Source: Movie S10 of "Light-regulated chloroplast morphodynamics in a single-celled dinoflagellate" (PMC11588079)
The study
The authors image living cells of Pyrocystis lunula, a nonmotile, crescent-shaped marine dinoflagellate about 100 µm long with a stiff cell wall, and expose whole cells or small parts of them to light to study how the chloroplasts respond.

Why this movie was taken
It belongs to the local-stimulation experiments, in which a 488 nm laser at low power (3.25 mW/cm²) is scanned over a 6.8 × 6.8 µm region, either at the periphery or in the centre of the cell. Here the region is central (white box), in what the paper calls the cytoplasmic core area. No drug treatment is mentioned. The signal is chloroplast autofluorescence (excited at 637 nm) in a red look-up table; the cell wall is not labelled. Single panel, confocal; stacks had 80–100 steps of 0.5 µm, but how they are displayed is not stated. Stated stimulation time for central stimuli is 3.9 s; its exact timing relative to the frames is not given. 15 frames, printed clock 0.0 to 14.7 min, about 1 min apart. Scale bar 20 µm.

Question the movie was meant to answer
What happens, if anything, to the chloroplasts when only a small central region is lit, where in the cell, and when?

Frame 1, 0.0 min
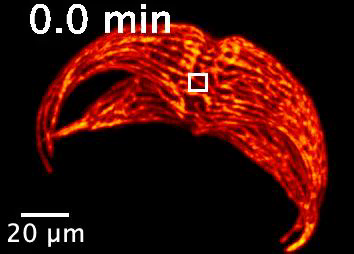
The chloroplasts of this cell are spread out in their light-harvesting arrangement, with fluorescent strands running from the central region far into both horns of the crescent. The signal is chlorophyll autofluorescence, so it reports plastids only; the stiff wall, vacuole, nucleus and cytoskeleton are invisible. The strands branch and join into a fine mesh, run mostly lengthwise on either side of the core, and gather into narrow bundles toward the tips. Dark spaces, such as the large one between two bundles in one arm, lack plastids and are probably vacuole. Around the core the mesh is more irregular, with small plastid-poor pockets, one of which might hold the nucleus.

Known from other work, *P. lunula* spreads its plastids in dim light and draws them toward the cell centre under strong light, which lowers light capture and probably photodamage. Because the cell cannot swim away, internal rearrangement is its main means of avoidance, with cytoskeletal transport the likely driver.

The experiment asks whether lighting only the core, where the box covers a few dim strands, is enough to trigger a response, and whether it stays local or spreads to unlit plastids. A single frame shows no movement, so this extended network serves as the baseline.

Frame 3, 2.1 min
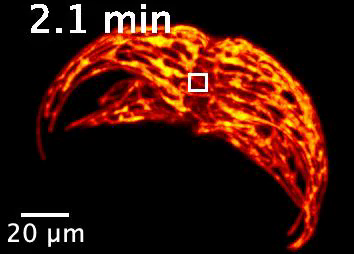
The plastid network is now contracting across the cell, far beyond the lit box. During the first minute the strand ends barely shift, yet the chlorophyll signal rises by about 15–35% over most of the network within 35–45 µm of the box and falls toward both tips, while the plastid area shrinks by only about 2%. Plastids are therefore probably already sliding inward along strands before the ends withdraw. Total signal also rises, by about 17%, so fluorescence yield probably increases too. By 2.1 min neighbouring strands have gathered into thicker cords around widening, rounded plastid-free gaps. In the horn with the large dark space, strand ends draw back by up to about 10 µm and the inner bundle separates from the outer ones. The opposite tip retreats only slightly.

Plastids do not pile up in the box, whose signal ends close to where it began. The core toward the concave side looks dimmer and less stranded, while the cords flanking it brighten. This argues against simple attraction to the light, and suggests a signal spreading from the core or tension passing through a connected network. Cytoskeletal pulling probably drives the retraction. Without an unstimulated cell here, a response to the imaging light cannot be excluded.

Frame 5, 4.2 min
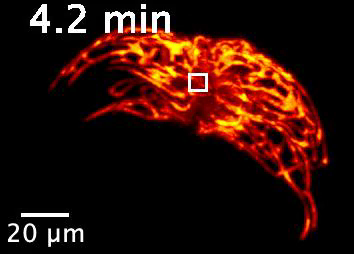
The plastid network is now withdrawing from both horns, and faster than before. The outermost strand in the horn with the large dark space draws back roughly 10 µm by 3.2 min and nearly 20 µm more by 4.2 min, while the inner bundle retreats only about 8 µm. In the other horn, outer strands pull back by more than 10 µm over the last minute, leaving two thin strands that reach almost to the tip. Such uneven retraction suggests that strands are hauled along separate tracks or tethers; the late speed, about 0.3 µm/s, is plausible for motor-driven transport.

Behind the ends, the mesh opens into rounded gaps, cords thicken nearer the core, and some strands form hairpin loops, perhaps because they stay joined to neighbours or buckle as they shorten. The core toward the concave side keeps losing strands and dimming. The box itself brightens a little, to about the typical level of the network, but the bright cords lie around it, so no dense clump of plastids forms at the lit spot. If the 3.9 s stimulus came near the start, the response far outlasts it, suggesting a sustained cell-wide signal.

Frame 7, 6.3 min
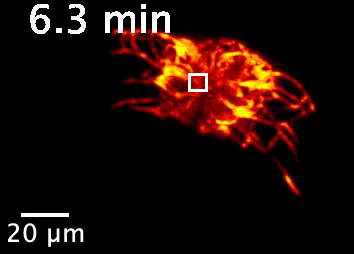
The plastids have now largely emptied the horns and are packing into dense clumps around the core. In the horn that had the large dark space, the outer strands retreat about 20 µm by 5.2 min and roughly 12 µm more by 6.3 min, while the inner bundle moves only about 13 µm in all. In the other horn, the two strands nearest the tip separate: one withdraws about 30 µm, while the other lags and remains joined to the network by a faint, straight thread.

Thin, straight strands trailing from the clumps, some still cross-linked, suggest tension on a connected network, probably from cytoskeletal motors. The hairpin loop is gone by 6.3 min, presumably drawn into the mass.

The box stays dimmer than the clumps flanking it, but its signal creeps up and is now about that of the average part of the network. Since all strands are moving toward the cell centre, its brightness alone shows neither attraction to the lit spot nor avoidance of it. The stiff wall should keep its shape, so plastids move within an unchanged cell; packing them probably increases self-shading and reduces light capture.

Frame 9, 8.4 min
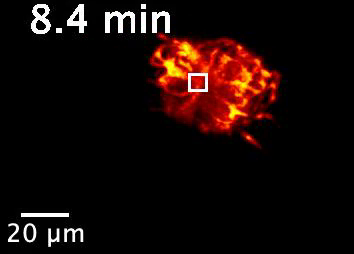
The plastids have nearly completed their withdrawal from both horns and now form one compact mass around the core. The leading strand ends in each arm move about 10 µm or slightly more by 7.4 min but only about 5 µm more by 8.4 min, perhaps because the mass is getting crowded.

The lagging strand does not slow: it covers roughly 11 and then 14 µm, about 0.2 µm/s, while staying elongated and pointing at the mass. Hardly any plastid signal now links it to the rest, so it is probably carried along an unlabelled cytoplasmic strand by motors, although a plastid thread too thin to detect could still be pulling it. Elsewhere, strands fold into loops at the edge of the mass, suggesting slack being gathered in.

The brightest clumps shrink and look more broken up. Plastids may be spreading within the mass, but self-absorption, bleaching or lower fluorescence yield could contribute. The box has brightened to the level of the plastids immediately around it, though the flanking clumps are brighter. Plastids are therefore reaching the lit area as the network converges on the cell centre, without concentrating there preferentially.

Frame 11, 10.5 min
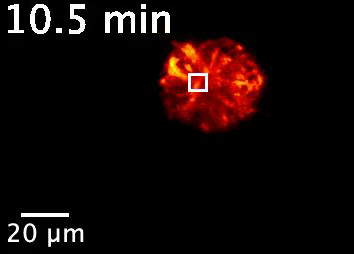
The plastids are completing their retreat, and the mass is rounding up around the core. The lagging strand has reached or joined the mass by 9.5 min. A shorter neighbouring strand still projects then, and by 10.5 min most of it has been drawn in, leaving only a very faint thread. Along the cell's long axis the mass shrinks from about 55 to 45 µm, while its width stays near 40 µm. Compaction is therefore almost purely lengthwise, as expected if plastids are hauled in from the horns; the sides may already lie close to the wall.

Short strands now stand out radially around the core, perhaps marking cytoplasmic tracks that converge there. A faint streak crosses the box, which has become brighter than about four-fifths of the mass, though the brightest plastids lie off to one side. Because the whole network is converging on the cell centre, plastid signal arriving here need not mean attraction to the light.

The clumps fade most on the side where the lagging strand came in. Tighter packing alone should brighten them, so redistribution in depth, self-absorption, bleaching or quenching probably contributes.

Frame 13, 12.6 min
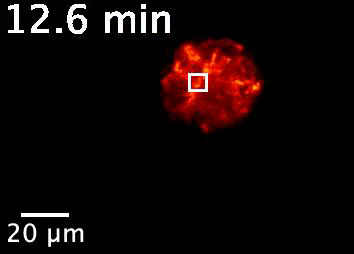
The plastids have reached the end of their withdrawal and are now being held as a compact, nearly round mass. It shortens by only about 2 µm along the cell's axis, against about 10 µm in the previous two minutes, and its width stays near 40 µm. A faint thread still projects into one horn at 11.6 min but is gone by 12.6 min, so the last straggler is now in. Packing or the transport tracks probably set the limit, and nothing re-extends yet.

Inside, rearrangement continues: the large clumps on one flank shrink and dim, the opposite side loses its fine gaps, and a small notch opens in the margin. Short radial strands persist beside the core. The area shrinks by only about 6%, so sideways packing does not explain the fading; bleaching or quenching may contribute, but its unevenness suggests local plastid movement, perhaps in depth, too.

The box is now brighter than about nine-tenths of the mass, mainly because it holds its signal while the flanks fade. A persistent plastid-rich centre is expected if the transport tracks converge there, so this is weak evidence for plastids gathering at the light itself.

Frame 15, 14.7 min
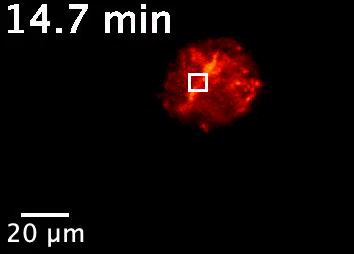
The plastids are now being held in the retracted state while those inside the mass keep rearranging. The mass stays about 42 by 40 µm, and nothing visibly re-extends along the horns, so its size has reached a plateau.

Within it, the clumps on the outer flank dim and break up, while a clump just outside the box brightens by 13.7 min. By 14.7 min this clump has merged with a radial strand, and a strand on the opposite side of the core is brighter too. Plastids may be moving inward along tracks that converge near the nucleus, though changes in depth could look the same. Uniform bleaching alone cannot produce this local brightening, although it could still add to the overall fading. The box dims slightly and stays below its new neighbour, yet remains brighter than most of the mass; plastid signal is thus concentrated around the cell centre, with no sharp peak at the lit spot.

Overall, central stimulation is followed within about 2 min by cell-wide retraction, mostly complete by 10.5 min and not reversed by 14.7 min. Showing that the lit spot caused it would require an unstimulated control.

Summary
*Pyrocystis lunula* cannot swim away, so it changes its light exposure by moving chloroplasts within a fixed wall. At 0.0 min the plastids form a fine, branched network reaching far into both horns. In the first minute chlorophyll signal rises by about 15–35% over most of the network within 35–45 µm of the box and falls toward the tips, so plastids probably begin sliding inward before strand ends move. By 2.1 min strands across the cell have gathered into thicker cords around widening gaps. Withdrawal then accelerates to about 0.3 µm/s in the fastest strands by 4.2 min, unevenly within and between horns. The horns are largely empty by 6.3 min, and by 8.4 min most plastids lie in one mass around the core. The last large strands enter by 10.5 min and a thin thread by 12.6 min. The nearly round mass, about 42 by 40 µm, then persists to 14.7 min while its interior keeps rearranging and dims overall. Cytoskeletal motors probably haul the plastids, perhaps along tracks converging near the nucleus, with tension through the network contributing. Packing probably increases self-shading and lowers light capture.

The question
The movie clearly shows what, where and when: plastids throughout the cell, including those far from the lit box, retract toward the core. Contraction is visible by 2.1 min, withdrawal is strong at 4.2 and 6.3 min, nearly complete by 8.4–10.5 min, and unreversed at 14.7 min. The box does gain plastid signal: it matches its immediate surroundings by 8.4 min and is brighter than most of the mass from 9.5 min, though never its brightest part. Its central position confounds attraction to light with retraction to the cell centre. In the companion movie with a peripheral box, the lit region empties and plastids move toward the centre, so simple attraction is unlikely. That cell, filmed at the same intervals, keeps its unlit horn extended to 14.7 min with only about 10% less plastid area in that half. Imaging light alone is therefore an unlikely cause of complete withdrawal, and stimulus position seems to decide whether one horn or both empty. Cause is still not proven: these are single cells, stimulus timing is unstated, and no unstimulated cell is shown.

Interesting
1. A lagging strand travels inward at about 0.2 µm/s around 7–8.4 min with little visible plastid connection. Plastids may ride cytoplasmic tracks individually, without being pulled by neighbours. Moderately confident; a thin link could be missed. Label actin, microtubules and cytoplasm, sever strands with a laser, and inhibit each filament system.

2. Chlorophyll signal per area holds from about 4 to 7.4 min, then falls by about a third by 14.7 min although the plastids are packed together, while a patch beside the core brightens. In the peripherally stimulated companion, packed plastids do not fade over the last four minutes, so bleaching by imaging alone is less likely, though display scaling may differ. Photoprotective quenching, self-absorption or depth changes could contribute. The fading is clear; quenching is uncertain. Use fluorescence-lifetime imaging, full stacks and laser-only controls.

3. One horn's outer strands withdraw well before the last strands leave the opposite tip, which still reach far out at 4.2 min. Signal arrival, track layout or local anchoring could differ. The asymmetry is clear, its cause speculative. Image calcium alongside plastids at faster intervals, and shift the stimulus toward either horn in many cells.

